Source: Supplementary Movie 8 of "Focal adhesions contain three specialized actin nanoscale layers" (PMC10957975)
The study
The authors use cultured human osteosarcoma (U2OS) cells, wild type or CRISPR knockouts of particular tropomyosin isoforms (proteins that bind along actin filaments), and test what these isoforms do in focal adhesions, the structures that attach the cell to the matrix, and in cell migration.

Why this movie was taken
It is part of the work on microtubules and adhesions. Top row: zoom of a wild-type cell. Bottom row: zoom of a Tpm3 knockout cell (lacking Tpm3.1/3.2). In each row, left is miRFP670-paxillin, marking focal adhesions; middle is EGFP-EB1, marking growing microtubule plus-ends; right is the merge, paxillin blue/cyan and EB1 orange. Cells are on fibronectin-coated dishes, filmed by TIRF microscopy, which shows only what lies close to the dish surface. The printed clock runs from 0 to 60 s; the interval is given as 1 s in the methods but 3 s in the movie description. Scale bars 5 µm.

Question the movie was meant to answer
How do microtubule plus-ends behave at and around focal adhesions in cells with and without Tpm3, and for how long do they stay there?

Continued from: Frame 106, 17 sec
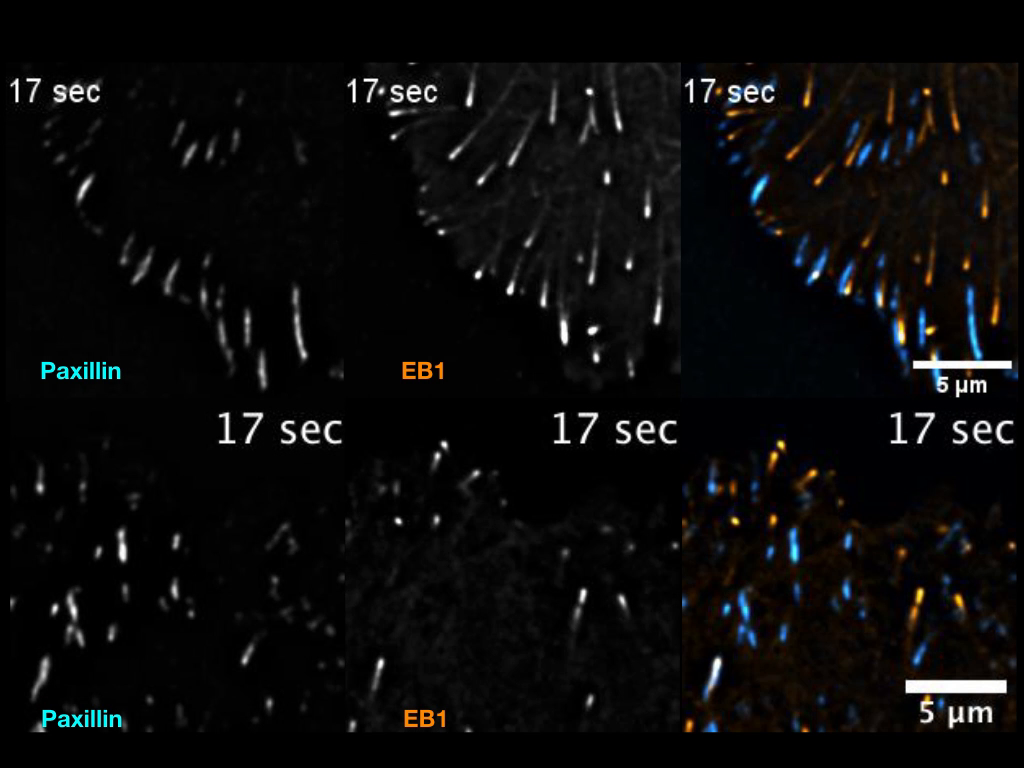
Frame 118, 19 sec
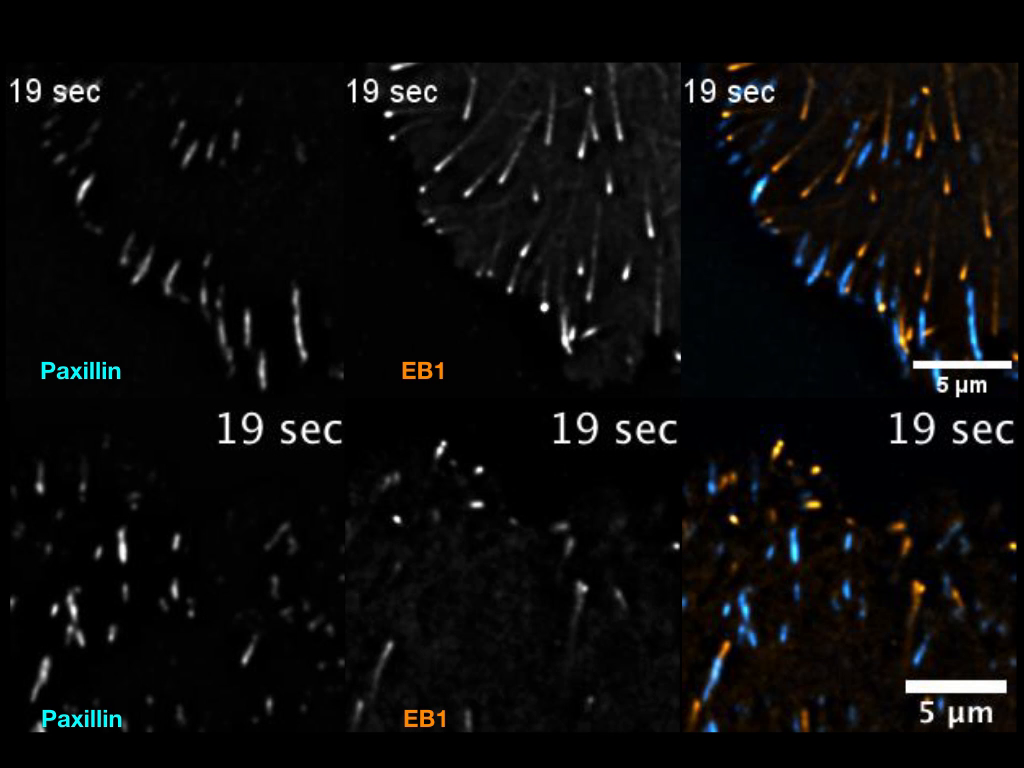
Several wild-type residences now end while others continue, so holding looks like slowed growth with eventual release. At the long adhesion, EB1 disappears from the outer end after some 17 s of nearly continuous occupation, and a nearby tip fades to a lattice trace; growth arrest or exit from the TIRF layer could explain both. EB1 also weakens on one lower-edge adhesion. On a neighbour, however, the tip creeps about 0.3 µm outward and its EB1 becomes a compact bright spot, while the clustered tips creep outward and spread into a fork, supporting several microtubules there. Interior comets cover roughly 1 µm in the same time.

In the knockout, the tip on the large adhesion grows another 1 µm or so off its outer end, confirming passage, and EB1 appears at the inner end as another tip probably follows. The two tips at the protruding edge merge and stay nearly still; beyond the oblique adhesion, the merged tip also stalls and dims. The tip inside the protrusion, now at the edge of the faint small adhesion, has barely moved since 15 s. Pausing therefore survives Tpm3 loss, at an adhesion as well as at the margin. Adhesions remain stable in both cells.

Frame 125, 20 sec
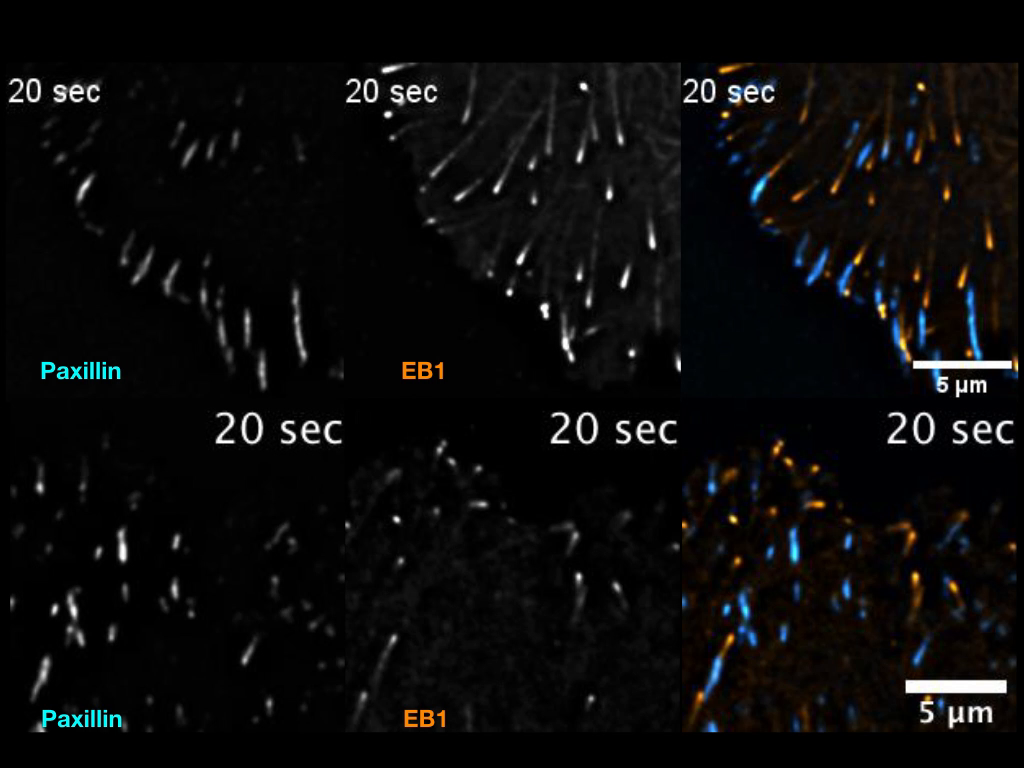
Wild-type adhesions show both release and continued use. EB1 on the brightest adhesion drops by more than half while another comet approaches it, so occupancy there depends partly on replacement. The compact spot lower on the edge stays but becomes two-lobed, probably as a second tip joins, and the forked cluster nearby loses its side branches as its brightest tip advances along the adhesion. EB1 also brightens near the outer end of the long adhesion that had emptied by 19 s. With no comet seen arriving, renewed growth or return to the TIRF layer is plausible. Interior comets advance about 0.4–0.6 µm.

In the knockout, the tip beyond the oblique adhesion grows about 0.5 µm outward and brightens, so its stall was only a brief pause. The tip that left the large adhesion keeps growing at about 0.45 µm per second, as fast as before, with another following at the inner end. EB1 weakens on several tips held at the protruding edge, although another spot appears beside them; beside the faint small adhesion it stays bright. Paxillin is unchanged in both cells.

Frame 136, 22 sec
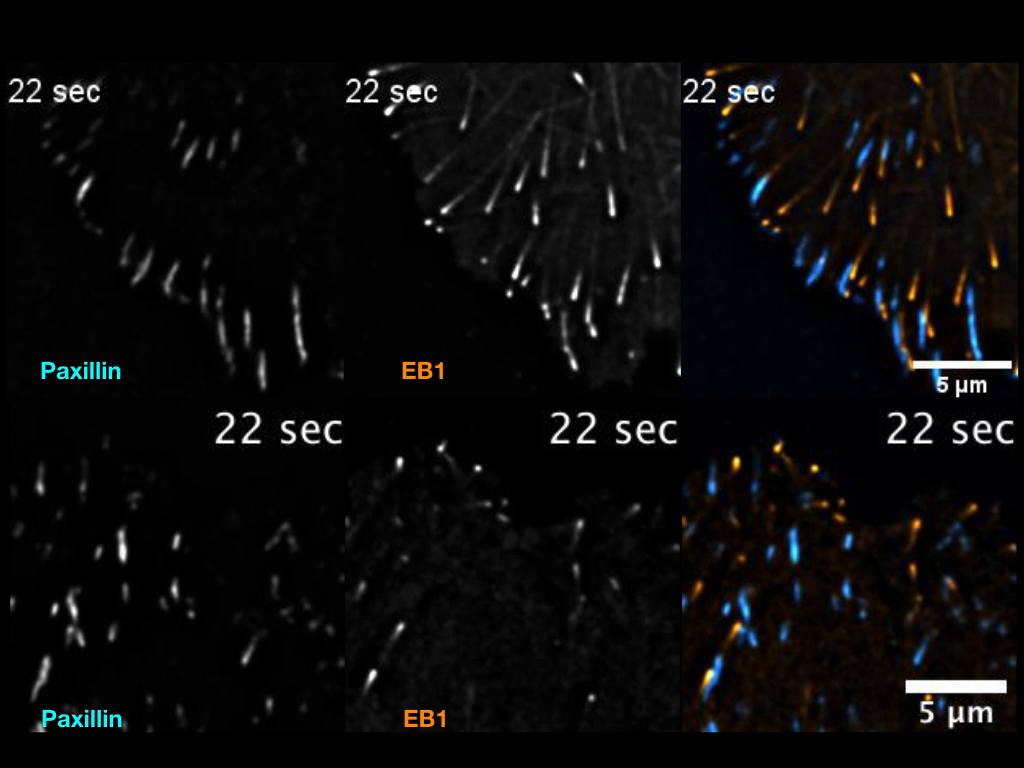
Wild-type microtubules keep gathering at adhesions already in use. Beyond the brightest adhesion, EB1 stays put while a second spot appears beside it and another comet grows about 1 µm toward them. The comet that had approached the adhesion itself dims to a lattice trace, so arrival does not guarantee continued growth. Lower on the edge, a tip advances along an adhesion toward one nearly fixed at its outer end, another grows over 1 µm alongside a neighbouring adhesion, and the cluster creeps outward. The EB1 that reappeared at the long adhesion at 20 s falls by about half but does not disappear.

In the knockout, the following tip grows about 1.2 µm along the large adhesion, repeating its predecessor's route. The leading tip reaches the next adhesion and slows there from about 0.45 to 0.2 µm per second, so adhesions can slow growth without Tpm3. EB1 weakens on a tip at a small adhesion further along and on the one beside the faint small adhesion, while two at the protruding edge stay almost still, again suggesting that pausing at the cell boundary does not need Tpm3. Paxillin remains stable in both cells.

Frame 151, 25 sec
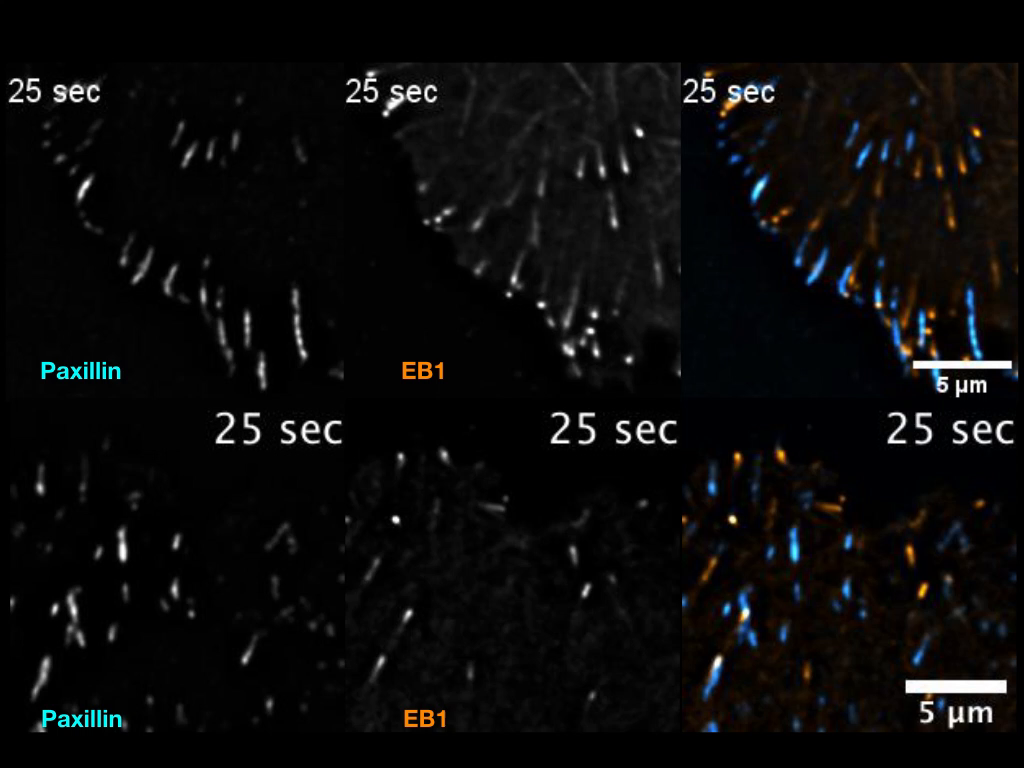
Near wild-type adhesions, comets now shorten into compact EB1 spots. Because comet length reflects growth speed and how quickly EB1 sites are lost behind the tip, these microtubules have probably slowed. Beside one lower-edge adhesion the elongated signals become several separate spots, supporting multiple tips at one site. The small group beyond the brightest adhesion persists, and EB1 occupies the middle of a neighbouring adhesion. Behind them, tips still advance about 0.7–1 µm, but many dim together, so a small focus change may contribute to the fading.

In the knockout, the following tip reaches the outer end of the large adhesion and slows there to 0.1–0.2 µm per second. Its predecessor, about 0.8 µm further on, moves along the next adhesion at roughly half its earlier rate. Both tips are therefore slowed at adhesions, without stopping. Two tips at the protruding edge remain nearly still while a third fades. Beside the faint small adhesion, EB1 recovers at the point it has marked since 15 s, either through renewed growth or a replacement tip. Adhesions stay stable in both cells.

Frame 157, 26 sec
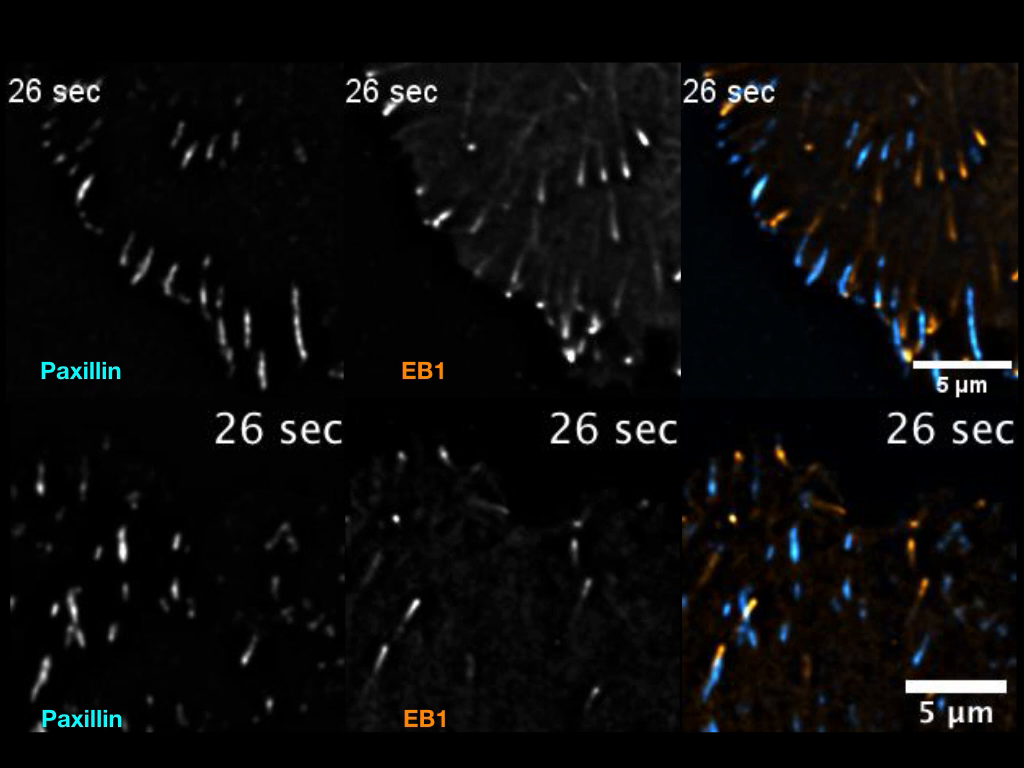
Wild-type tips stay grouped at adhesion sites while two slowed knockout tips speed up and leave theirs. Beyond the brightest wild-type adhesion, separate EB1 spots become one elongated bright signal, and those in the lower-edge cluster also join. Renewed growth or convergence of neighbouring tips could produce this, so the slowing I inferred at 25 s was brief at best. EB1 brightens at the outer end of one lower adhesion, whereas interior comets advance about 0.3–0.6 µm.

In the knockout, the following tip grows about 0.6 µm off the outer end of the large adhesion, after some 2 s of slower growth there. Its predecessor also moves about 0.6 µm, leaving the flank of the next adhesion after about 4 s. Both contacts were therefore brief slowing followed by release, and both comets remain long, consistent with sustained polymerisation. The tip beside the faint small adhesion stays bright and fixed. The two tips at the protruding edge barely move, although EB1 dims at one of them. Paxillin is unchanged in both cells.

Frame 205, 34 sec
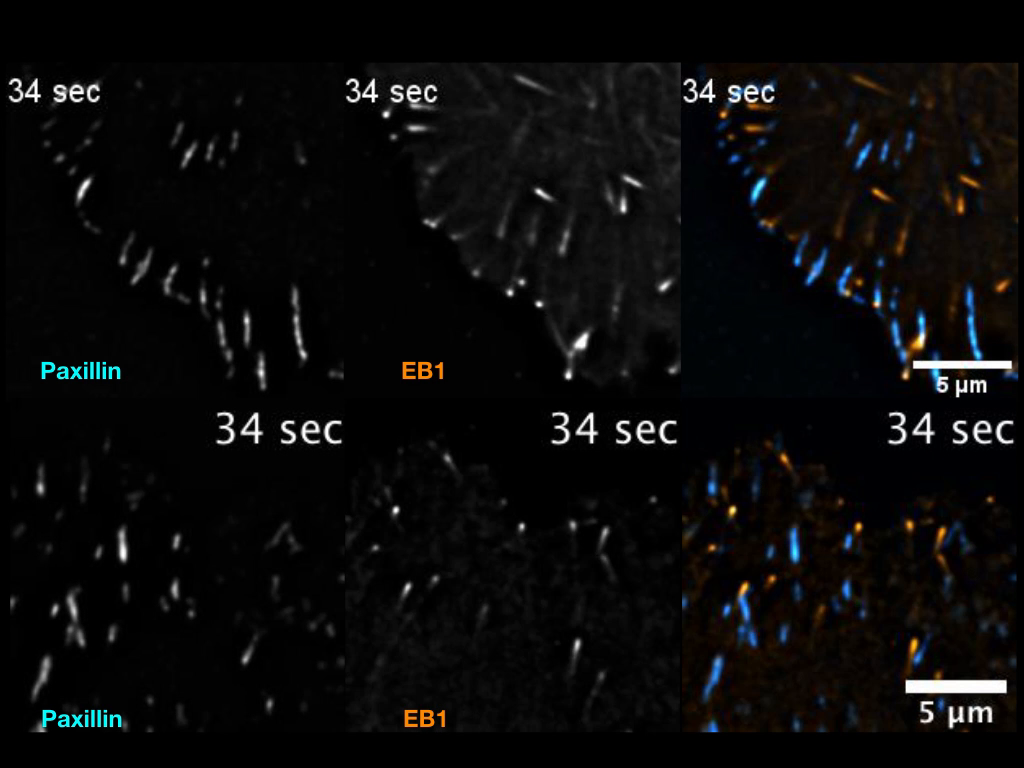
Wild-type adhesion sites hold tips for several seconds, with slow creep and turnover. At the outer end of one lower-edge adhesion, EB1 remains throughout these 8 s, creeping about 1 µm toward the margin before dimming. Signals alongside its neighbour gather into one bright patch, consistent with several microtubules sharing the site, and two adhesions further along the edge keep EB1 at their outer ends throughout. Beyond the brightest adhesion, the joined EB1 signal shifts slightly toward the margin and stays bright until about 32 s, then dims. The tip at the long adhesion's outer end persists until about 31 s before fading.

In the knockout, the following tip grows over 3 µm from the large adhesion at a steady 0.4–0.5 µm per second, passing along the next adhesion on nearly its predecessor's route and slowing only at its outer end. Another comet grows along the oblique adhesion. Beside the faint small adhesion, EB1 dims by 29 s, then a comet forms at 30 s and barely moves. This site has been used repeatedly since 15 s, so long residence at an adhesion survives Tpm3 loss. Paxillin stays stable in both cells.

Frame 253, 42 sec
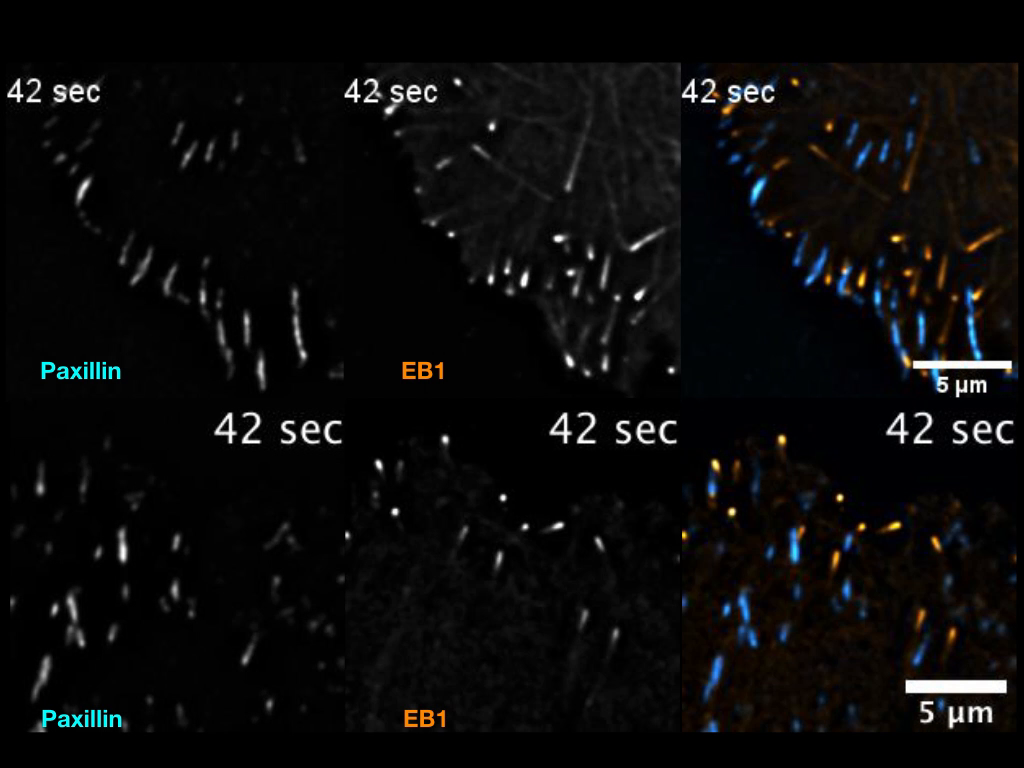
Wild-type adhesion sites now lose one set of tips while another arrives. The EB1 patch shared beside a lower-edge adhesion breaks up by about 36 s, its remaining signals shifting outward and dimming, so the group is not held indefinitely. A new set of comets then reaches the edge from about 38 s. Several shorten to compact spots on or between adhesions, suggesting slower growth, and one tip creeps only about 0.5 µm to the outer end of a lower adhesion.

In the knockout, a tip grows onto the brightest adhesion at 38 s, crosses it at about 0.5 µm per second, halts at the outer end at 40–41 s and is dimming by 42 s: mostly passage. It came along the path of the tip that had passed two other adhesions, so one microtubule may have visited three in turn. Yet EB1 sits on the faint small adhesion for most of the interval, another tip reaches the outer end of the small protrusion adhesion, and from 39 s two spots stay almost fixed, one about 0.5 µm beyond a neighbouring adhesion and one at the margin. Tpm3 loss therefore leaves slowing possible, perhaps aided by the cell boundary. Paxillin is unchanged in both cells, so the turnover is in tips, not adhesions.

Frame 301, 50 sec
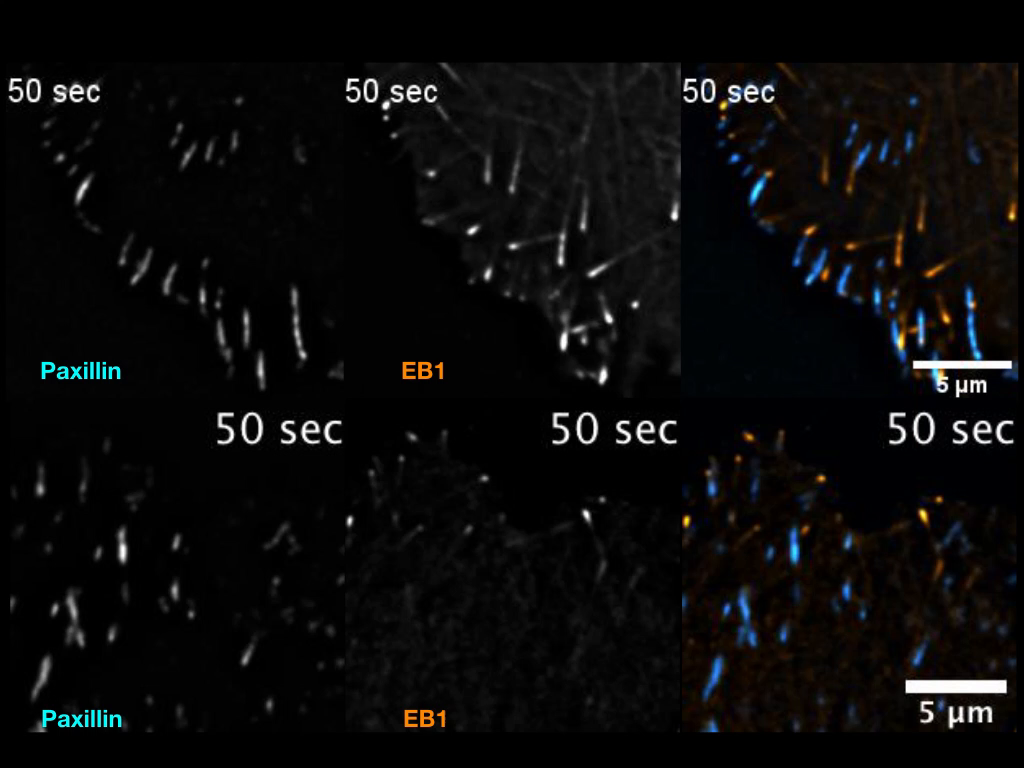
Tips slow at adhesions in both cells, so Tpm3 loss does not abolish retention there. In the wild-type cell, comets funnel onto the lower-edge adhesions. From 46 to 50 s one bright tip creeps about 0.8 µm along an adhesion while an interior comet covers almost 2 µm, and another sits almost fixed at the outer part of a neighbouring adhesion, brightening at 50 s. A third stays from 45 to 49 s on an adhesion before fading, so residences remain unequal.

In the knockout, an EB1 tip overlaps a near-margin adhesion from 43 s, barely moves until 46 s, then lengthens outward and is lost by 50 s; a second tip stays at that adhesion's outer end until about 46 s. The long occupation of the faint small adhesion ends at 47 s, when its tip grows outward as a comet. Elsewhere, paired tips grow away from the oblique adhesion and dim, and a new comet reaches the margin. Many knockout comets fade together between 46 and 50 s, so a focus change may shorten apparent dwell. Paxillin is stable in both.

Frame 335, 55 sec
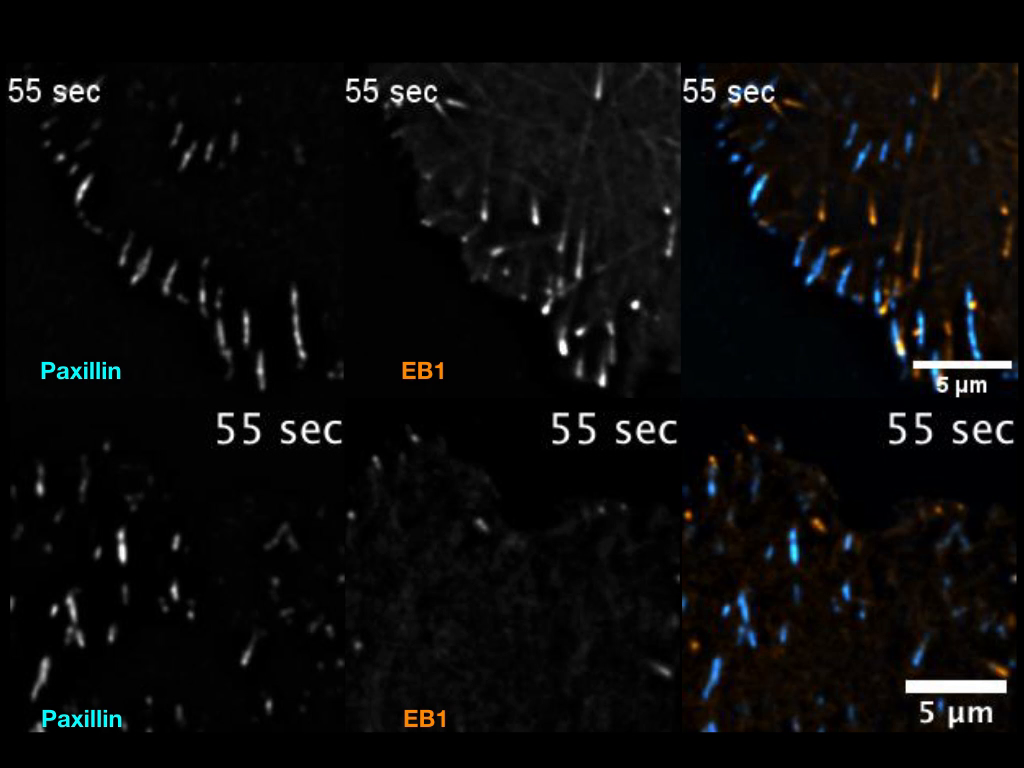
Wild-type tips keep being slowed and regrouped at adhesions. Two interior comets advance about 2 µm or more while EB1 at one lower-edge adhesion stays almost fixed throughout, its separate spots joining into one elongated signal by 54 s, probably several microtubules closing up. At the adjacent adhesion, tips arrive around 52 s and creep off its outer end. EB1 at the inner end of the long edge adhesion fades by about 52 s and returns in the same place by 55 s, consistent with paused then resumed growth, brief TIRF exit or a replacement tip. An oblique comet shrinks to a lattice trace by 52 s, so growth can also end before the edge.

In the knockout, EB1 becomes bright at the outer end of the same near-margin adhesion from about 52 s, peaks at 53 s and is still there, dimmer, at 55 s. This contact has lasted at least 3 s, and most knockout comets are now dim, so its length says little yet about shortened residence. Other tips spread along the protruding edge and fade. Paxillin is unchanged in both cells, so these visits still produce no visible adhesion turnover.

